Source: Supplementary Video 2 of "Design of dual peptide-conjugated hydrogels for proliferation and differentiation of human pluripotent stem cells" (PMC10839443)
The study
The authors graft one or two cell-binding peptides onto poly(vinyl alcohol-co-itaconic acid) hydrogels, grow human pluripotent stem cells on them in xeno-free medium, and test growth, pluripotency and differentiation.

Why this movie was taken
It is part of the test of cardiac differentiation. Human induced pluripotent stem cells (line HPS0077) were grown for ten passages on hydrogel carrying a vitronectin-derived and a laminin β4-derived peptide (P-VN2C+KKLB), then put through a cardiac induction protocol with a GSK-3β inhibitor (CHIR99021) and a Wnt inhibitor (IWR-1). It is a single-panel transmitted-light view that looks like phase contrast; no fluorescent marker is described for it, so the colours are not reporters. The day of induction, frame interval and scale are not stated, and no clock or scale bar is visible in the frames supplied. About 255 of the 558 frames are distinct; the rest are repeats.

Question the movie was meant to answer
How does the culture look and behave after cardiac induction, is there any movement in it, and if so where and with what timing?

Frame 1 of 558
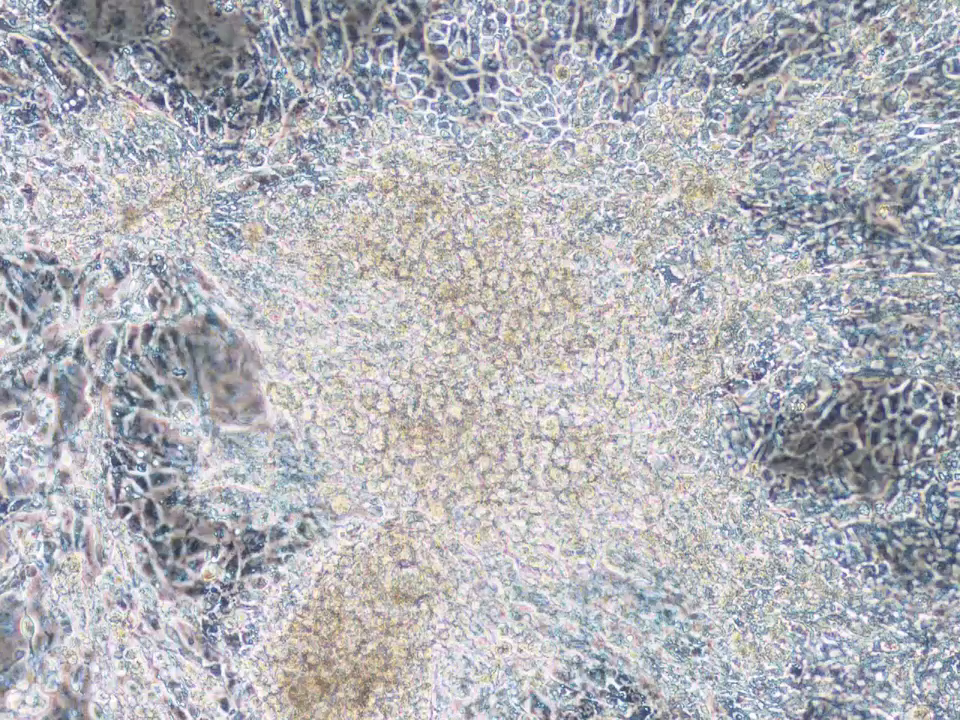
The hiPSCs in this dish have been pushed toward heart muscle and now form a mixed, multilayered tissue, whose contractility the movie is about to test. In other hPSC cultures, CHIR99021 blocks GSK-3β, so β-catenin accumulates and drives cells into mesoderm; IWR-1 then stabilises Axin and shuts Wnt signalling down, letting cardiac progenitors form. Cardiomyocytes that mature from them fire spontaneously: calcium entry triggers release from the sarcoplasmic reticulum, sarcomeres shorten, and gap junctions pass the excitation on, so a connected sheet twitches as one. The grafted vitronectin and laminin β4 peptides give integrins and probably other receptors a hold on the hydrogel, anchoring the tissue against that pull.

At this moment the cells have piled into a dense central mass, too thick to resolve individual cells clearly, with thick extensions reaching outward. Around it, flatter cells meet at polygonal borders in a thinner layer, and elongated cells line up in streams leading away from the mass, which suggests tension along them. The flat cells may be non-cardiac, but shape alone cannot identify either population. One still frame cannot show beating; if cardiomyocytes are coupled here, the dense mass should shorten rhythmically and tug its thinner neighbours.

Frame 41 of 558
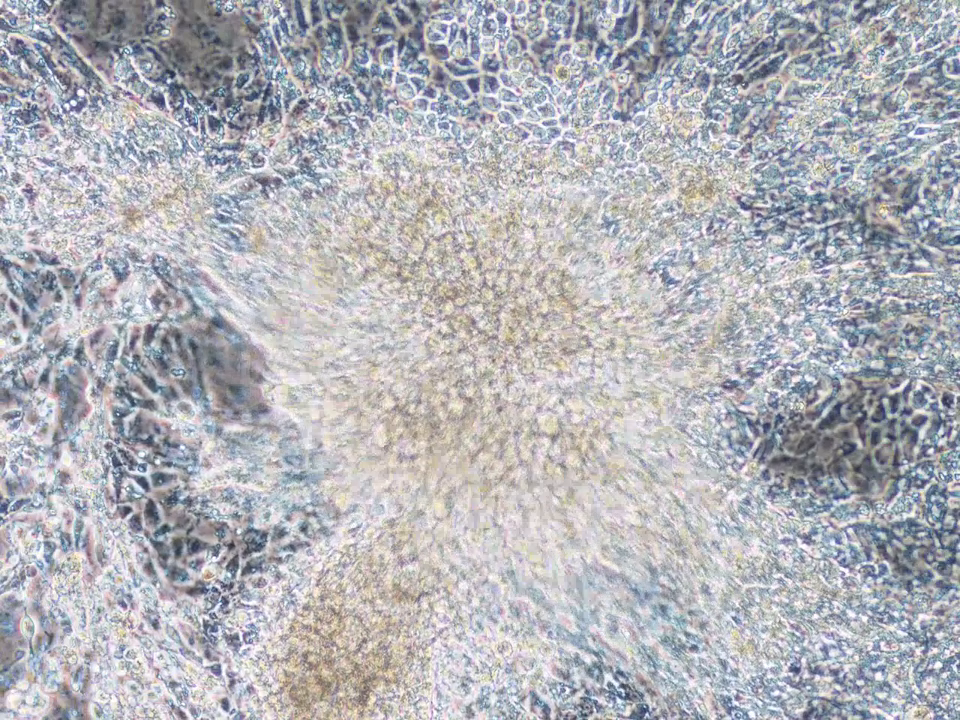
The central mass has twitched once, the first sign here of working heart muscle, and is already about halfway through relaxing. It stays still until about frame 27, although from about frame 24 cells at the field edge beyond the elongated-cell flank creep slightly outward, away from it. The mass then pulls in, mostly by frame 31, stays fully shortened at about frames 33 to 38, and lets go from about frame 39. At the peak its area is roughly a tenth smaller. The elongated flank cells slide furthest, about one rounded-cell width, and the edge of the flat-cell gap moves about a third as far. The streaks converging on the middle at frame 41 are mostly smear of cells moving back outward.

Near-simultaneous shortening over a wide area fits electrically coupled cardiomyocytes, probably with one calcium rise driving many cells. The tissue around the mass is stretched as the mass shrinks, so the gap edge and outer elongated cells are probably pulled, not contracting. The compact lump is tugged only slightly without shrinking, and outlying polygonal cells barely move. The early edge shift may mean that excitation came from tissue outside the field. One twitch cannot establish a rhythm.

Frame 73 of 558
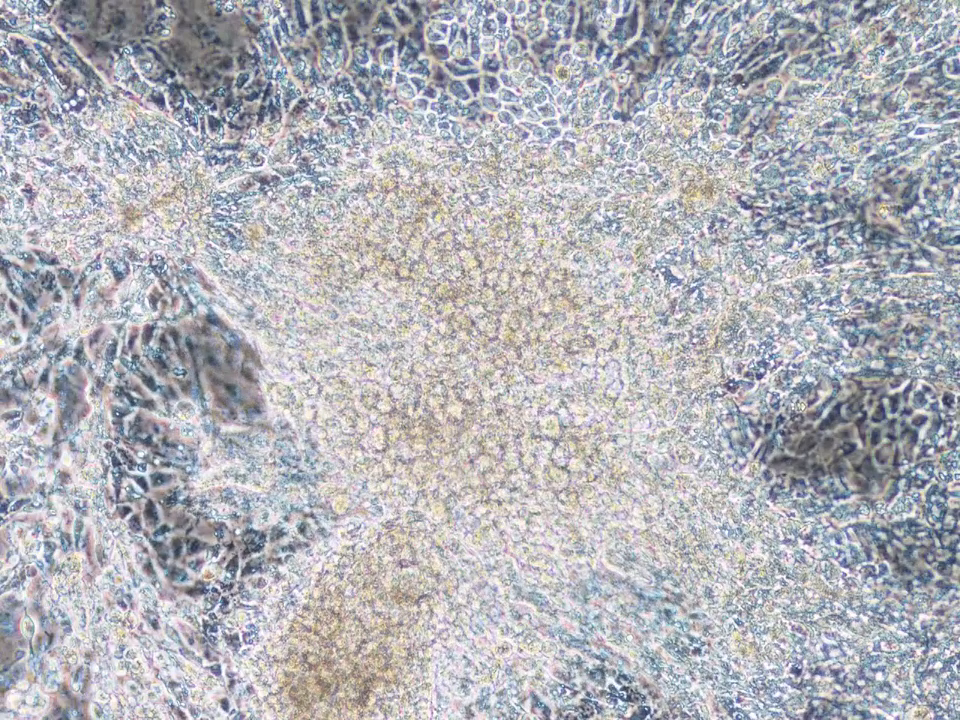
The contracted mass finishes relaxing, completing the first full twitch and making heart-muscle beating much more likely than a slow, lasting non-muscle contraction. About a quarter of the inward shift remains in the flanks at frame 46 and about a tenth at frame 52, and they are settled by about frame 57. The rounded cells of the mass are distinct again, and the edge of the flat-cell gap has slipped back outward. The tissue then rests through frame 73, with no second beat. From onset, the twitch lasted roughly 20 to 30 frames, though without a frame interval this gives no rate.

In cardiomyocytes generally, SERCA pumps calcium back into the sarcoplasmic reticulum and the sodium-calcium exchanger expels some, so cross-bridges detach. Stretched neighbours and matrix, with titin inside the cells, probably recoil and restore the tissue's length. The near-complete return suggests that adhesions to the hydrogel and between cells held. The pause would fit slow pacemaker depolarisation toward another beat, but one twitch does not show a rhythm.

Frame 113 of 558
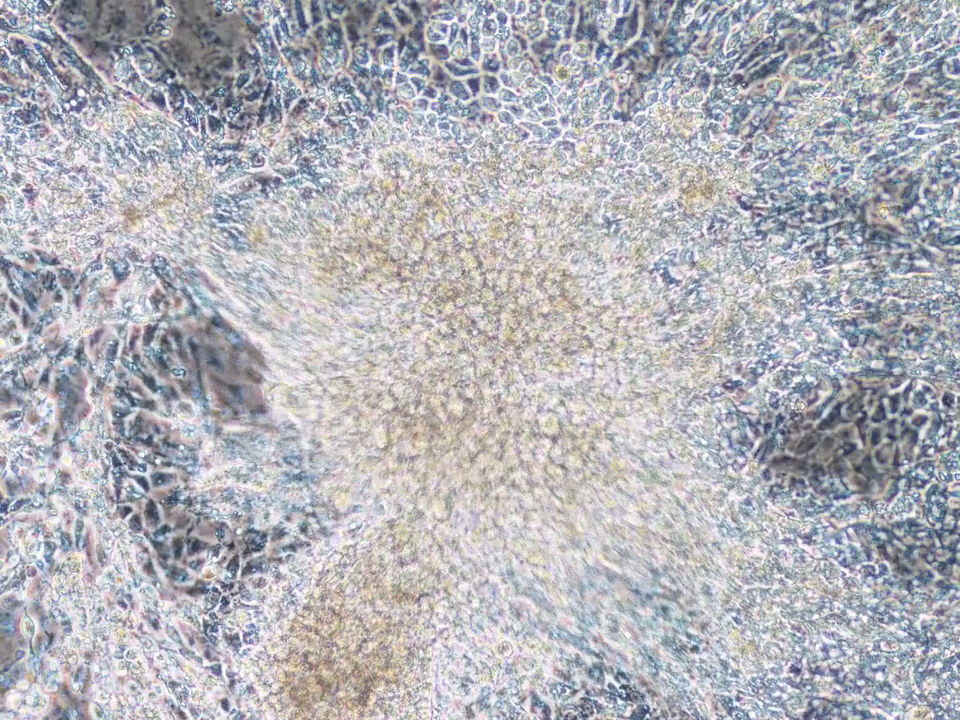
The heart-muscle tissue has fired a second beat, so the contraction recurs by itself in the same place. The mass rests through frame 93. At about frame 95 cells at the field edge beyond the elongated flank again shift slightly outward, one or two frames before the mass pulls in at about frame 97. It is fully shortened by frame 100, with the edge of the flat-cell gap drawn inward, and stays short at frame 106. By frame 113 only about a third of the shift remains, so the tissue is well into relaxing. The streaks are strongest during this fast lengthening.

The two onsets lie about 69 frames apart, with rest longer than shortening; one interval cannot show regularity. The same broad region shortens each time by nearly the same amount, which fits a coupled network driven by a pacemaker group. No clear wave is resolved within the mass, but the edge moving first twice suggests that excitation, or at least a pull, comes from tissue beyond the field. The lump below again moves only a little and the outlying polygonal cells scarcely at all, strengthening the view that they are passive, uncoupled or firmly held.

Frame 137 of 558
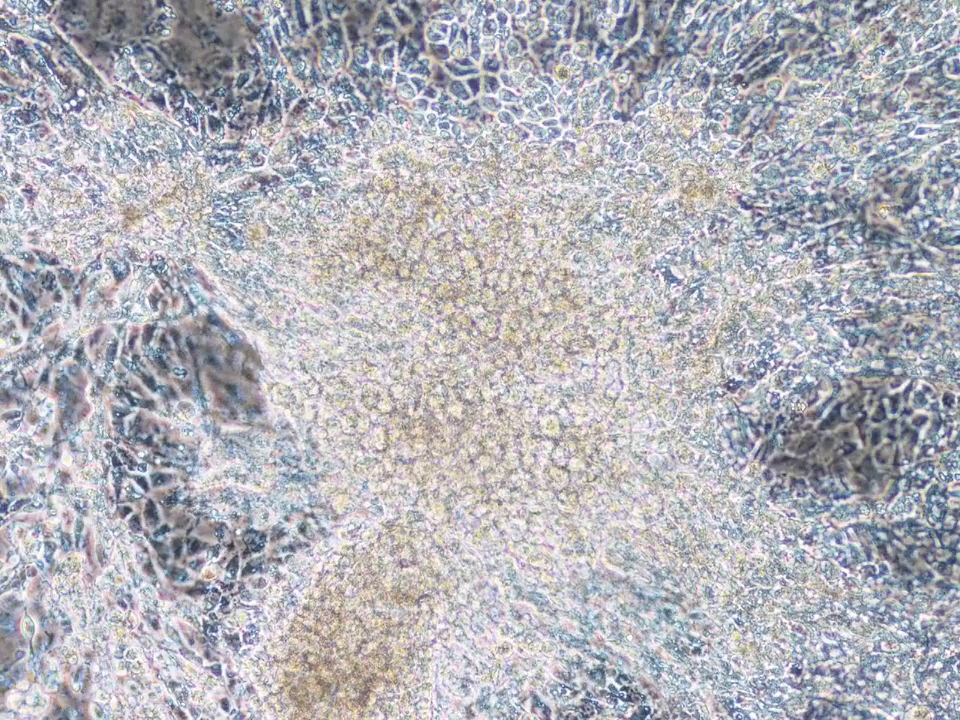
The heart-muscle tissue has finished its second twitch and gone quiet. The flanks are still spreading outward at frame 113; by frame 117 most of the lengthening is over, and by about frame 121 the rounded cells of the mass are distinct and the edge of the flat-cell gap is back near its resting place. Little moves from there through frame 137.

This twitch lasted roughly 20 to 28 frames, close to the first, so the contraction and calcium-removal machinery probably ran through a similar cycle both times. The tissue again returns to nearly the same shape, with no visible tearing or lasting shortening, which suggests that its attachments held through a second load. The quiet spell probably reflects the pacemaker cells slowly depolarising again, though voltage and calcium are not visible here. If the rhythm is steady, the next pull should start around frames 152 to 172, which would test its regularity.

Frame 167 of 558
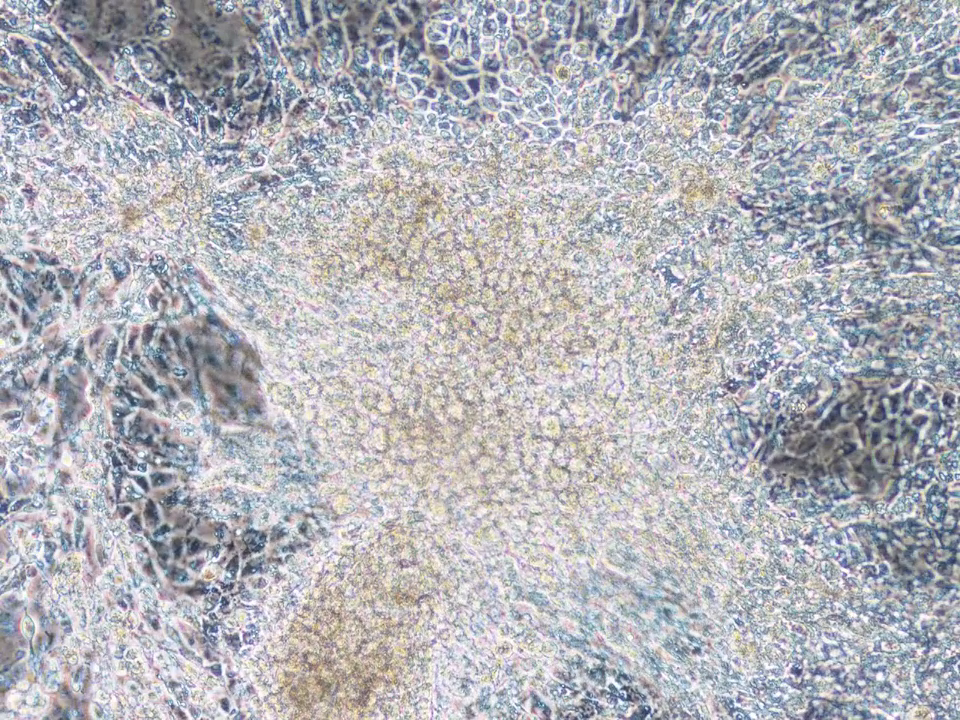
The heart-muscle tissue rests for almost all of this interval and begins to stir again at its end. From frame 137 to about frame 160 the rounded cells of the mass and the edge of the flat-cell gap hold their places. From about frame 161 cells at the field edge beyond the elongated flank creep outward, as before the earlier beats, and at frames 166 to 167 the lower part of the mass shifts very slightly while its outlines soften. The gap edge has not moved, so this looks like the foot of a third pull.

The quiet spell, from about frame 121, is similar in length to the previous one. That fits pacemaker cells that probably need a similar time to depolarise to threshold; in other stem-cell-derived cardiomyocytes, calcium released from internal stores drives an inward sodium-calcium exchange current that helps them do so (PMC6042741). The stable resting shape suggests that sarcomeres stay largely disengaged between beats. The edge moving first for a third time makes a lead from tissue outside the field more likely, although pull and excitation cannot be told apart here.

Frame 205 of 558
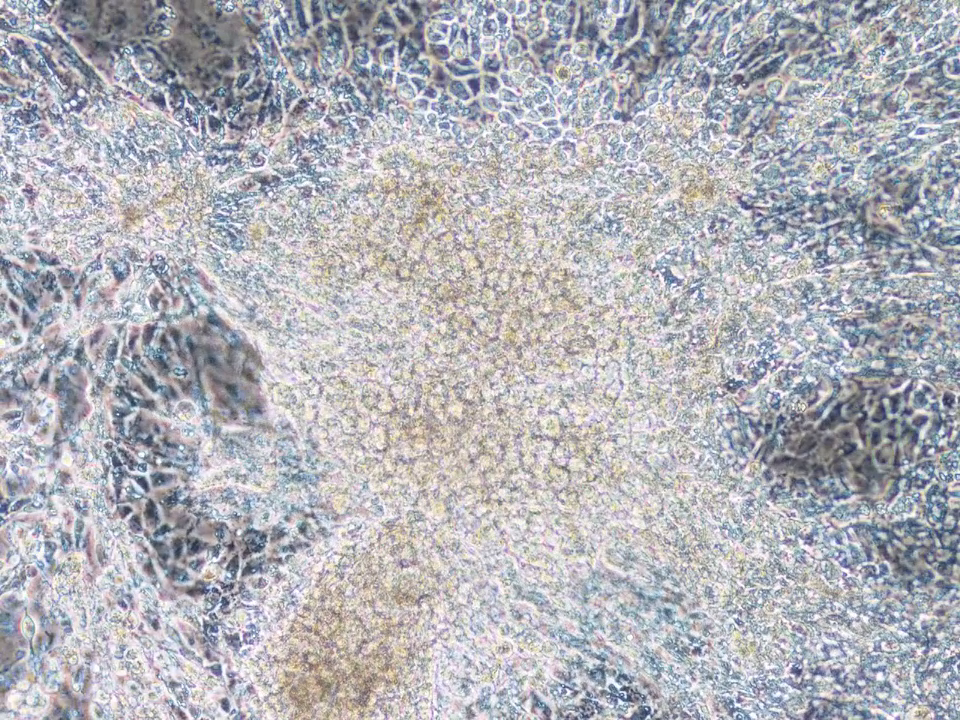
The heart-muscle tissue has fired a third twitch and relaxed again, so its contraction now looks like a fairly steady rhythm. The main pull comes at frame 168, directly after the small shift at frame 167, and the mass is fully shortened from about frame 171 to 176, with the edge of the flat-cell gap pulled inward. Release is fast: by frame 180, when the flanks streak most strongly, only about a quarter of the shift remains. By frame 186 the edge is nearly back, the rounded cells are distinct, and the tissue then rests through frame 205.

The onset falls at the late end of the predicted window but follows the second by about 71 frames, against 69 before, so the two intervals are equal within the error from repeated frames. Such recurrence fits intrinsic pacemaking, probably with calcium cycling fully reset between beats. The lump below still hardly moves. A steady rhythm would bring the next beat near frames 230 to 250.

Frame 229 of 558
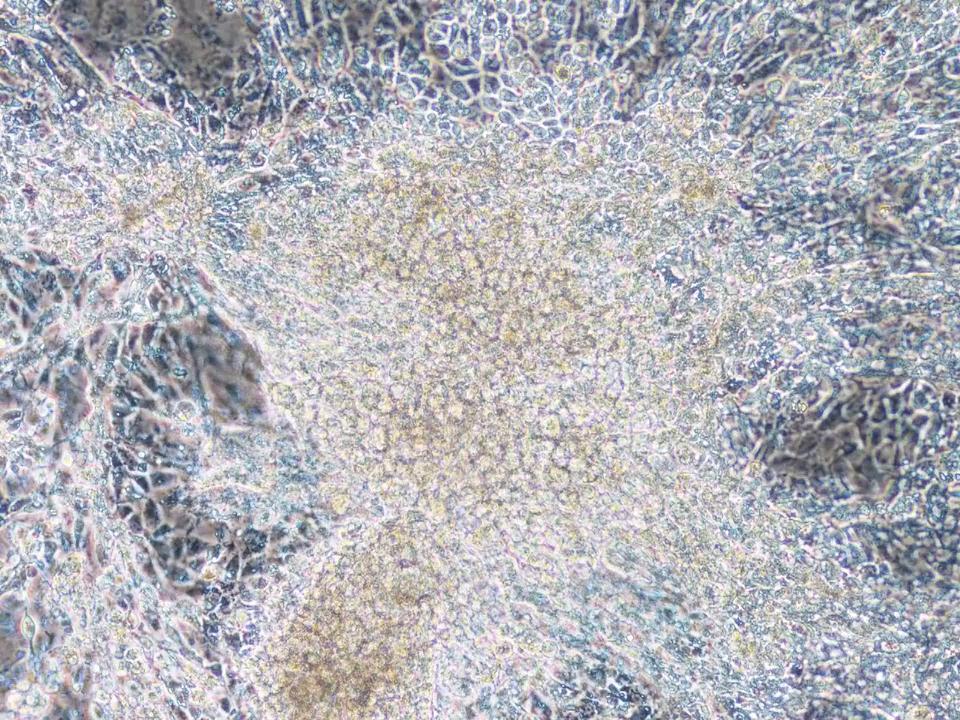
The heart-muscle tissue stays at rest throughout this interval: from frame 205 to 229 the rounded cells of the mass, its flanks and the edge of the flat-cell gap all hold their places. No part of the mass twitches on its own, so there is no sign of a second, independently paced group of cardiomyocytes here, although very small contractions could be lost in the texture of this thick tissue.

The quiet phase has now lasted about 40 frames since the third relaxation, similar to the one before it. With no early extra beat, a single dominant pacemaker group remains the simplest explanation; its cells are probably drifting back toward threshold while calcium stays low in the rest of the mass. The window predicted for the fourth beat is only just opening, so this pause neither confirms nor breaks the rhythm.

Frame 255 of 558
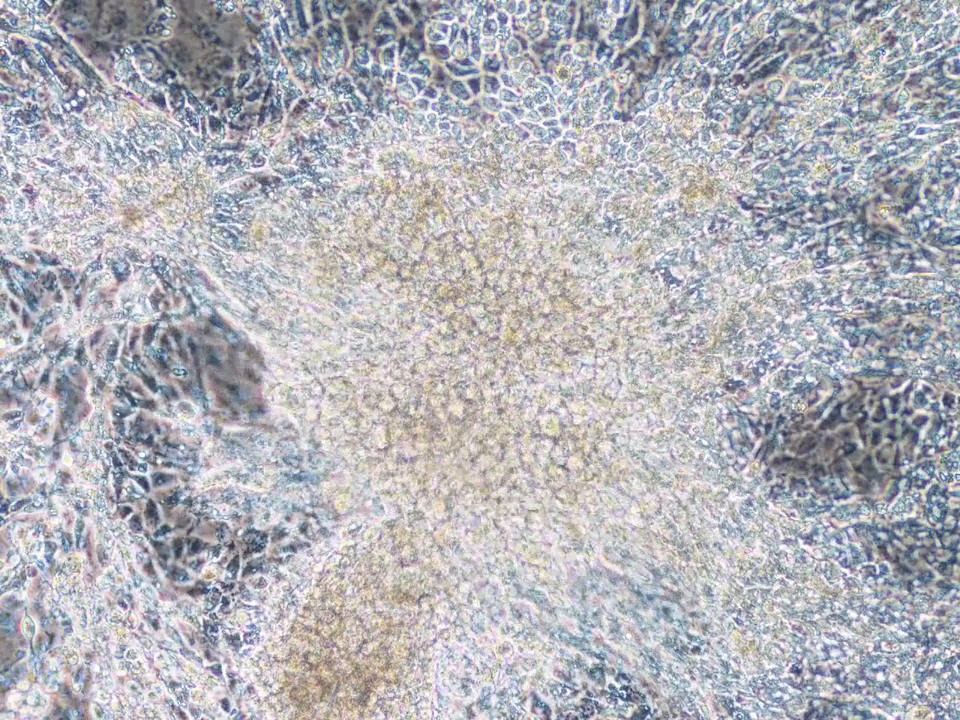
The heart-muscle tissue has fired its fourth beat, inside the predicted window, so a regular rhythm is now better supported. From about frame 235 cells at the field edge beyond the elongated flank shift slightly outward, while the mass rests through frame 238. By frame 242 its flanks have been pulled inward, along with the edge of the flat-cell gap. The edge stays inward through about frame 251 and is nearly back by frame 255, though some flank cells may still be settling.

This onset follows the third by about 72 frames, so all three intervals could be equal. Most of the pull took only a few frames, which fits a rapid, shared calcium rise. The hold that follows probably reflects cross-bridges staying engaged until calcium is cleared. Rounded cells in the upper middle of the mass, where the streaks converge, hardly travel, because opposing pulls balance there; that point need not be the pacemaker site. Since the edge has moved before every beat so far, the trigger more probably reaches the mass from tissue outside the field.

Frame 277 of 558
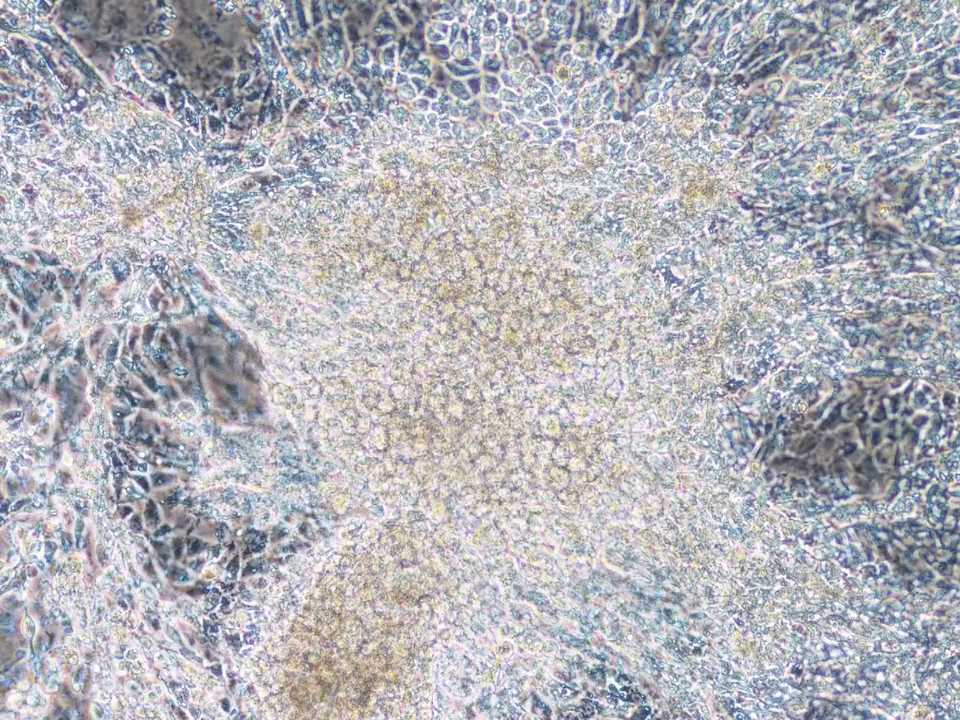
The heart-muscle tissue completes its fourth twitch and returns to rest. At frame 255 the edge of the flat-cell gap was already nearly home, but flank cells were still soft and streaked; by about frame 262 they are distinct, and the mass then holds still through frame 277. The last part of relaxation is therefore only a small settling of the flanks, probably as the remaining cross-bridges detach and the stretched surroundings finish recoiling. Slow decoding of the video after motion could also make the flanks seem to settle late.

From onset, this twitch lasted roughly 20 to 24 frames, within the range of the earlier ones, and the tissue again regains its resting shape. Four similar cycles give no visible sign of fatigue, lasting shortening or detachment. No extra beat follows, so the cells are probably recovering excitability while pacemaker cells drift toward threshold. At the average spacing of about 70 frames, the fifth onset should come near frames 303 to 315.

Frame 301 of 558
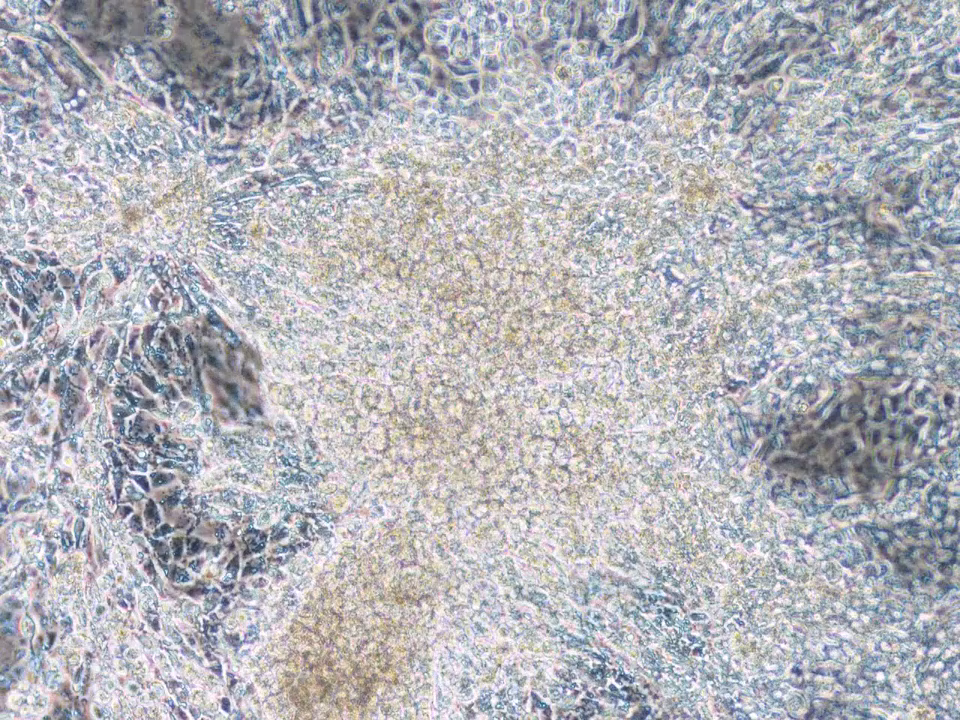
The heart-muscle tissue stays in its resting phase through frame 301, about 40 frames after the fourth relaxation, much like the earlier pauses. The rounded cells of the mass and the edge of the flat-cell gap keep their positions, with no extra beat, so one dominant pacemaker group, probably drifting toward threshold, still fits best.

The change that builds from about frame 291 to 301 is most likely a refocus, not a contraction: the flat cells of the gap sharpen while polygonal cells above and beside the mass blur into doubled outlines, yet none is drawn inward. The opposite responses suggest that these thin areas lie at different heights, as expected in an uneven, multilayered tissue or on a slightly tilted gel. A vertical heave of the mass could also alter focus, but the effect is gradual and reaches outlying cells that barely moved in earlier beats. The fifth beat is not yet due, so the rhythm remains untested here.

